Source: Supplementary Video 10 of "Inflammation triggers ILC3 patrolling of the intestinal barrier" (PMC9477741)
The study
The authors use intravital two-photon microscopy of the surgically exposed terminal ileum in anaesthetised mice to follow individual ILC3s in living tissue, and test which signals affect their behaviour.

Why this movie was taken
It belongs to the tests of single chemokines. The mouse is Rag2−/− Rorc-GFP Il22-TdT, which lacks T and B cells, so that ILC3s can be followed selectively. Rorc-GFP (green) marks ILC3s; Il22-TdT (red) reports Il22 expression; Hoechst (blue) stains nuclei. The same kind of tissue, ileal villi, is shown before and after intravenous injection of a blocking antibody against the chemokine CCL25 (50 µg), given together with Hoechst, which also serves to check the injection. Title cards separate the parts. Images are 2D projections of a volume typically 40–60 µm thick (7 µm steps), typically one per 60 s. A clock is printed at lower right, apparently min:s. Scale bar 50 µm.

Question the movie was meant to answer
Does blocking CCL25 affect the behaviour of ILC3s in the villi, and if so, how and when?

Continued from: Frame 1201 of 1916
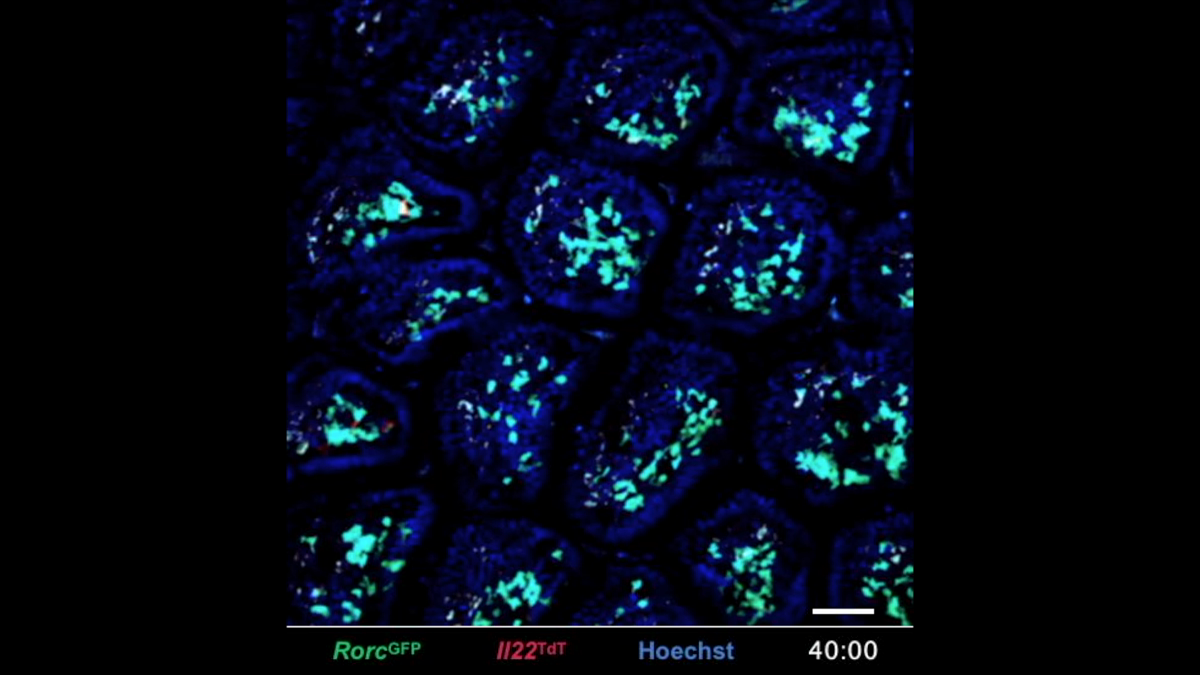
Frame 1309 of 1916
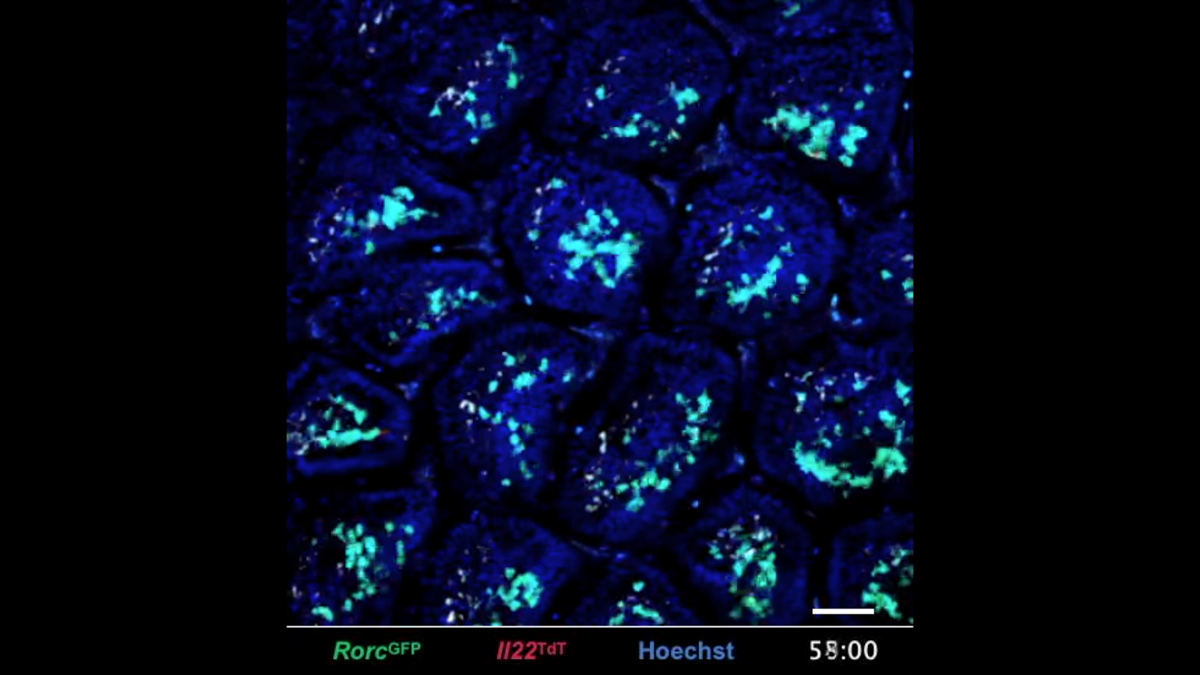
The ILC3s have largely stopped patrolling between 40 and 58 min, and the change is widespread rather than confined to one villus. Separable Rorc-GFP cells step only about 1 µm each minute, roughly a third of the baseline pace, and few move more than 10 µm in five minutes. In the villus beside the elongated one, the upper cells occupy nearly the same positions at 40 and 58 min; the chain in the elongated villus and the crescent in the large villus also hold. This fits loss of the CCR9 signal that sustains crawling. What remains is mostly local reshaping, such as the arms of the central cluster. The villus beside it is among the least confined: its scattered cells shift and finally form a diagonal band.

The Il22-TdT-positive cell in the tapered villus shows that the block is incomplete: it reaches the cluster's leading edge by 43 min, creeps about 24 µm along it by 48 min and is lost by 49 min, probably leaving the imaged depth. In the narrow villus below, the tip signal stays put.

Several villi widen in section and their gaps narrow, as with focal drift or tissue swelling, but the ILC3s remain about as abundant as at 40 min.

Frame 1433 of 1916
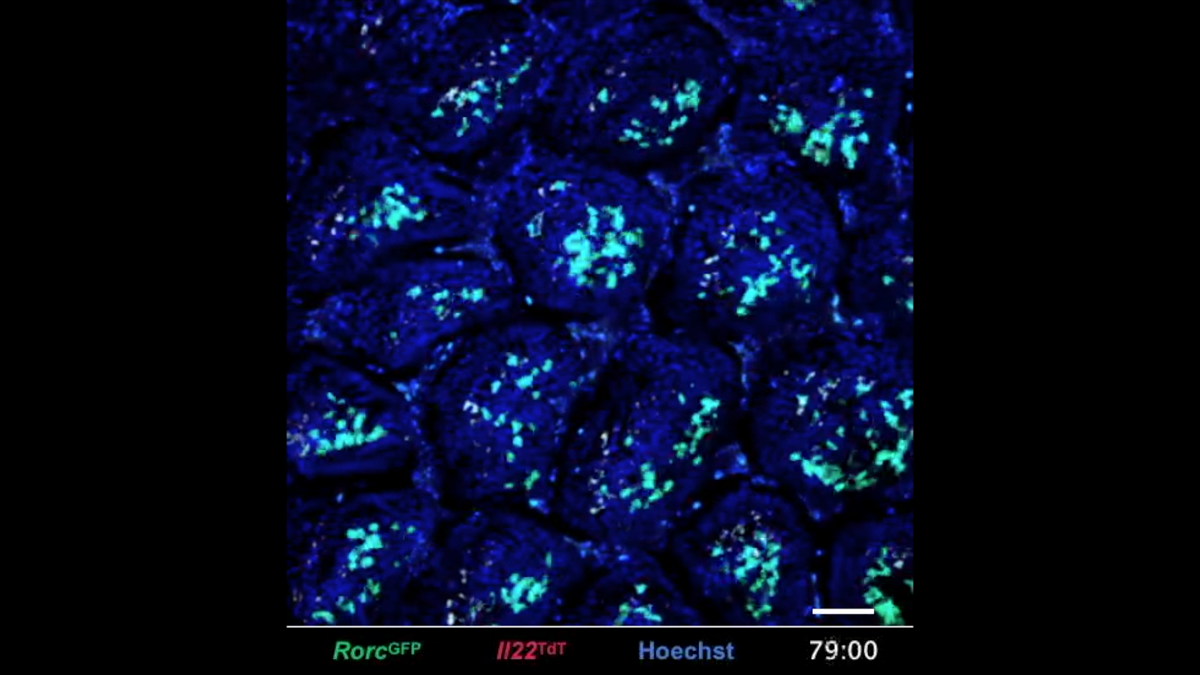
The ILC3s stay confined in nearly every villus to 79 min, as expected if CCR9 signalling is blocked, while they continue to reshape where they sit. Separable Rorc-GFP cells still step only about 1 µm each minute, with no recovery of patrolling. In the villus beside the elongated one, the upper cells keep almost the same arrangement throughout, with shifts of about a cell width, and the narrow villus above it keeps a similar row of cells in the later part.

Local motility persists: the compact central cluster extends arms at 64–65 min, then becomes rounder and more open, and the large villus's crescent loosens after 72 min. Cells look on average slightly rounder than at baseline, compatible with weaker polarity, although focal drift could contribute. The villi stay populated, so mass exit is unlikely. Declining perfusion or phototoxicity could also slow cells: in mice given isotype antibody in the same study, ILC3s also slow over one to two hours, but less at comparable times. Time alone therefore probably does not explain all of this confinement.

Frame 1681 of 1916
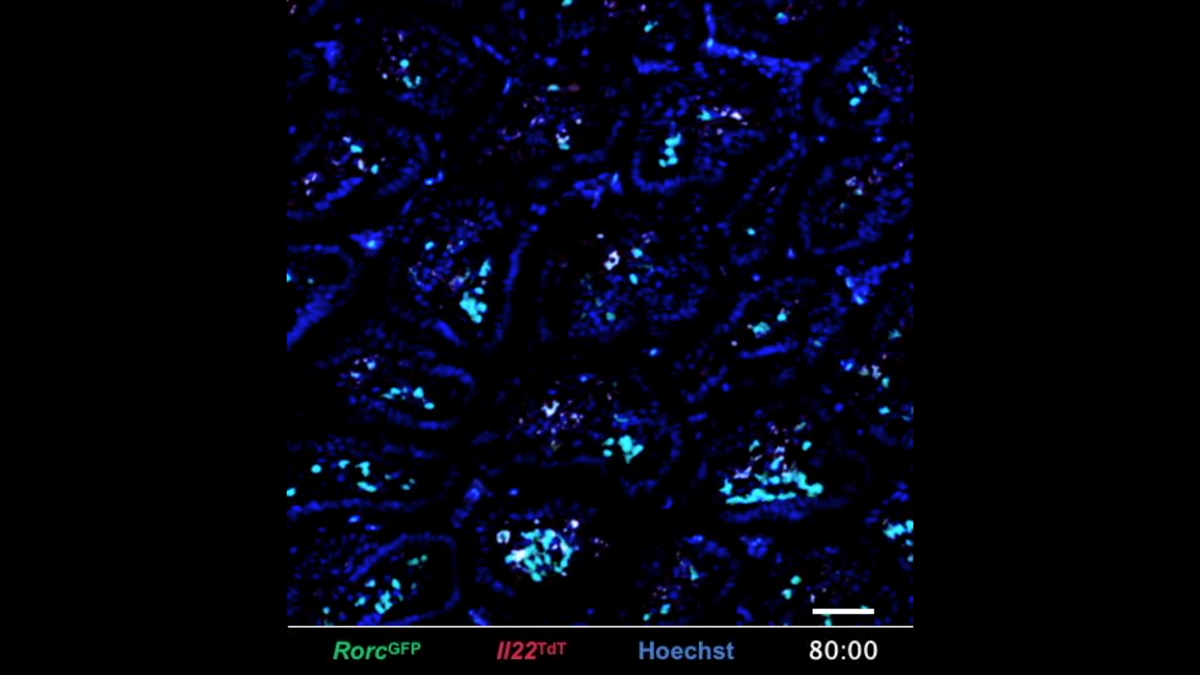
The ILC3s now enter the last period, from 80 min, but the villi have a different layout, so this is probably a new field or a large shift in depth. One minute of crawling could not rearrange whole villi, so these cells cannot be paired with those at 79 min.

Most villi here hold only a few Rorc-GFP cells, many compact and separate, while two still carry dense groups. In one of these, the ILC3s line up in rows along one flank of the core, close to the epithelium. The sparser look probably reflects sampling of different villi or levels rather than ILC3 loss in response to anti-CCL25. Compact shapes would fit weakened polarity once CCR9 signalling falls, but a still image cannot show arrest.

Hoechst sharply outlines the epithelial rims, and strong Il22-TdT is scarce. The test is now whether these cells stay put, with the caveat that this field may lack its own baseline.

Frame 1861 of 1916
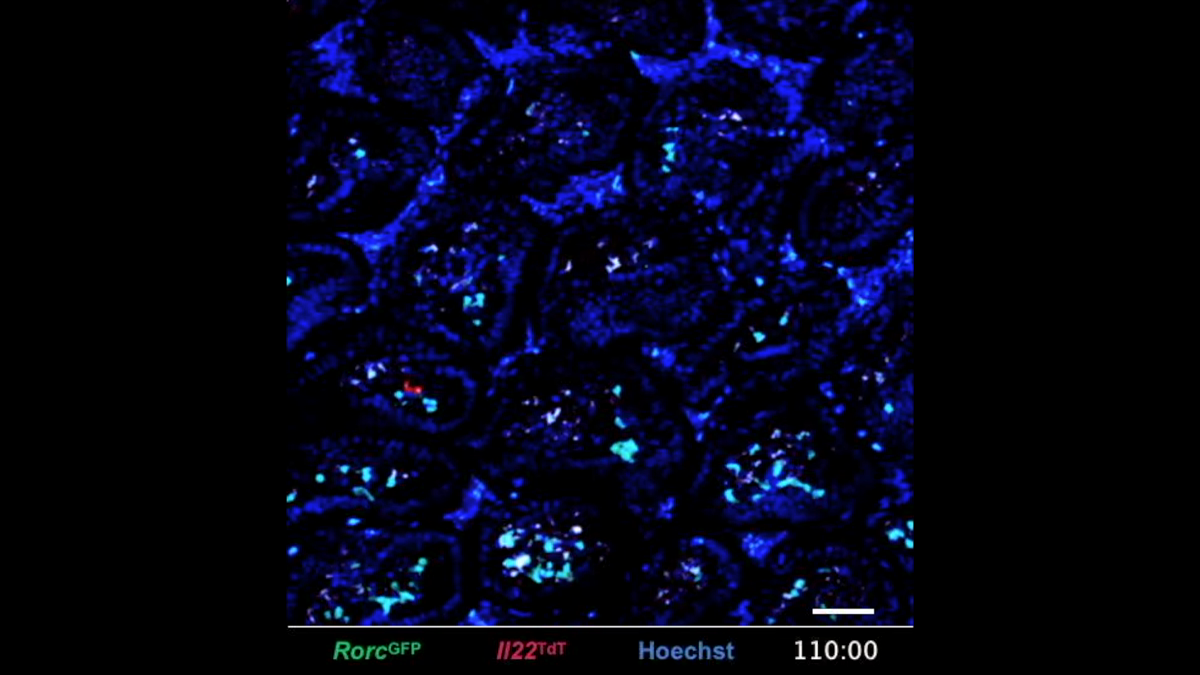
The ILC3s in this field also hold their places, so the confinement seen since 40 min extends to different villi and to 110 min. One compact Rorc-GFP cluster occupies the same spot from 80 to 110 min, and small groups in several narrower villi keep similar arrangements; separable cells step about 1 µm each minute, whereas baseline cells moved about three times faster. Cluster outlines still change, so the cells are probably wriggling or shifting locally rather than frozen. That fits loss of a CCR9 signal that sustains motility better than loss of guidance alone.

Some movement persists: the dense row along one flank loosens by 105–110 min. An Il22-TdT-positive cell appears in another villus at 108 min and is bent by 110 min, too abruptly for new reporter expression, so it probably entered the imaged depth by crawling or focal drift.

Pale specks and Hoechst dim around 95 min and recover by about 100 min while GFP does not, so this is an optical change rather than a cell response. Later drift exposes more nuclei between villi as GFP area falls by about a fifth, so thinning need not mean ILC3 loss. Prolonged anaesthesia or phototoxicity could also slow these cells.

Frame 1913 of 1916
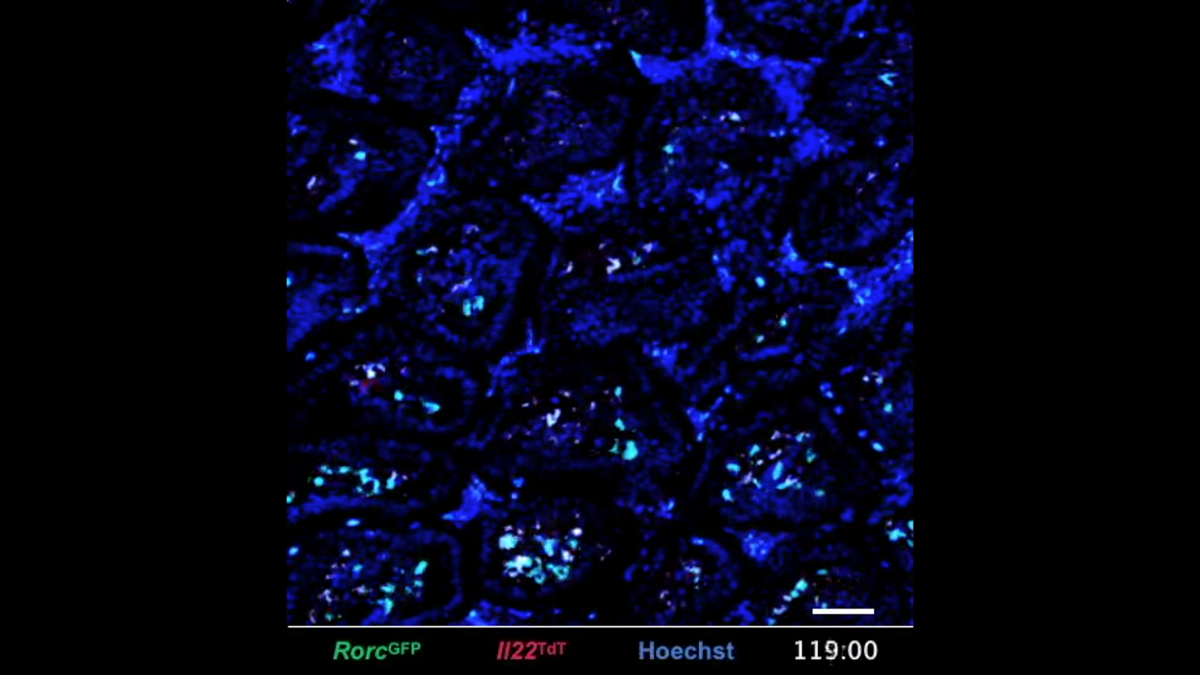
Most ILC3s remain confined at the end of the movie, but a few still migrate, so prolonged anti-CCL25 exposure coincides with reduced patrolling rather than complete arrest. The compact Rorc-GFP cluster and several small groups keep their places through 119 min. By contrast, the bent Il22-TdT-positive cell travels about 40 µm along its villus from 111 to 117 min, roughly 6–7 µm/min, while neighbouring GFP cells and pale specks barely move. This is close to the average pace of the Il22-TdT cell tracked at baseline, so crawling machinery is intact in at least this cell. It favours crawling over focal drift for its earlier appearance; its dimming probably means it is leaving the imaged depth. In the central villus, another GFP cell appears beside the specks, shifts about a cell width by 113–114 min, then stays put.

The abrupt thinning of other groups between 113 and 115 min coincides with more visible nuclei, so a depth shift is likelier than ILC3 loss.

Together this fits a delayed but sustained loss of CCR9-supported motility, with residual CCL25 or other cues still moving some cells. Without a baseline for this field, and because ILC3s also slow in isotype-injected mice late in imaging, time-dependent decline probably contributes.

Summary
ILC3s crawl within the lamina propria of each villus, probably confined by the basement membrane and epithelium. Epithelial CCL25 is known to guide lymphocytes through CCR9. Before injection, Rorc-GFP cells kept redistributing through the cores; separable cells stepped about 3 µm each minute, and one Il22-TdT cell crossed its villus and turned back, averaging about 7 µm/min. After anti-CCL25, Hoechst showed that the injection had reached the villi, yet patrolling stayed near baseline for about 20 min. It then declined gradually, reaching little more than 1 µm/min by 39 min in the same villi. From 40 to 79 min nearly every villus held its arrangement, with cells stepping about 1 µm/min and reshaping locally. From 80 to 119 min, in a different field, most cells were equally confined, although one Il22-TdT cell travelled about 40 µm at 6–7 µm/min. The lag probably reflects slow antibody penetration and clearance of stored CCL25. ILC3s stayed abundant through 79 min; later thinning is better explained by depth shifts than by loss.

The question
Yes, with caveats. ILC3 patrolling declined after anti-CCL25: near baseline for about 20 min (frames 721–840), falling from 20 to 39 min (frames 841–957), then a plateau of confinement from 40 min (frames 1201–1433) that persisted to 119 min (frames 1681–1913), compared with active baseline movement (frames 241–477). The share of separable cells moving more than 10 µm in five minutes dropped from about 40% to about 6%. In the study's isotype recordings ILC3s also slow, but later and less: one keeps its pace for about an hour, and both still move more at 40–60 min than cells here. The anti-CCL25 recording in mice given Ccr9−/− T cells shows a similar early slowing. This supports a role for CCL25 in sustaining motility, beyond time-dependent decline. It is not proof: few recordings are compared, cell density differs between them, the last field lacks its own baseline, and anaesthesia, phototoxicity or perfusion may add to the late slowing. Three-dimensional tracks from more mice would decide how much is specific.

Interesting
First, ILC3s and pale autofluorescent specks occupy opposite sides of many cores, often in the same direction (frame 721). This could mark separate niches, perhaps with specks in macrophages, but a shared villus tilt is at least as likely. I am confident of the pattern, not its cause; cleared whole mounts stained for macrophages, vessels and ILC3s would test it.

Second, Il22-TdT cells kept moving while neighbours stayed put: one crept about 24 µm at 42–48 min and another crawled 40 µm at 111–117 min. Il22-expressing ILC3s might depend less on CCR9, but these are two cells, and an Il22-TdT signal in another villus stayed still, so confidence is low. Tracking many reporter-positive and reporter-negative cells, with CCR9 staining, would test it.

Third, Hoechst-bright nuclei or debris become prominent between villi by 79 and 119 min. They increase late in the isotype recordings too, so they probably reflect prolonged imaging, shedding or depth drift rather than CCL25 blockade. If they are shed epithelial cells, tissue stress might itself slow ILC3s. Confidence is high that the signal increases, low about shedding. A membrane-impermeant death dye and cleaved caspase-3 staining would help.

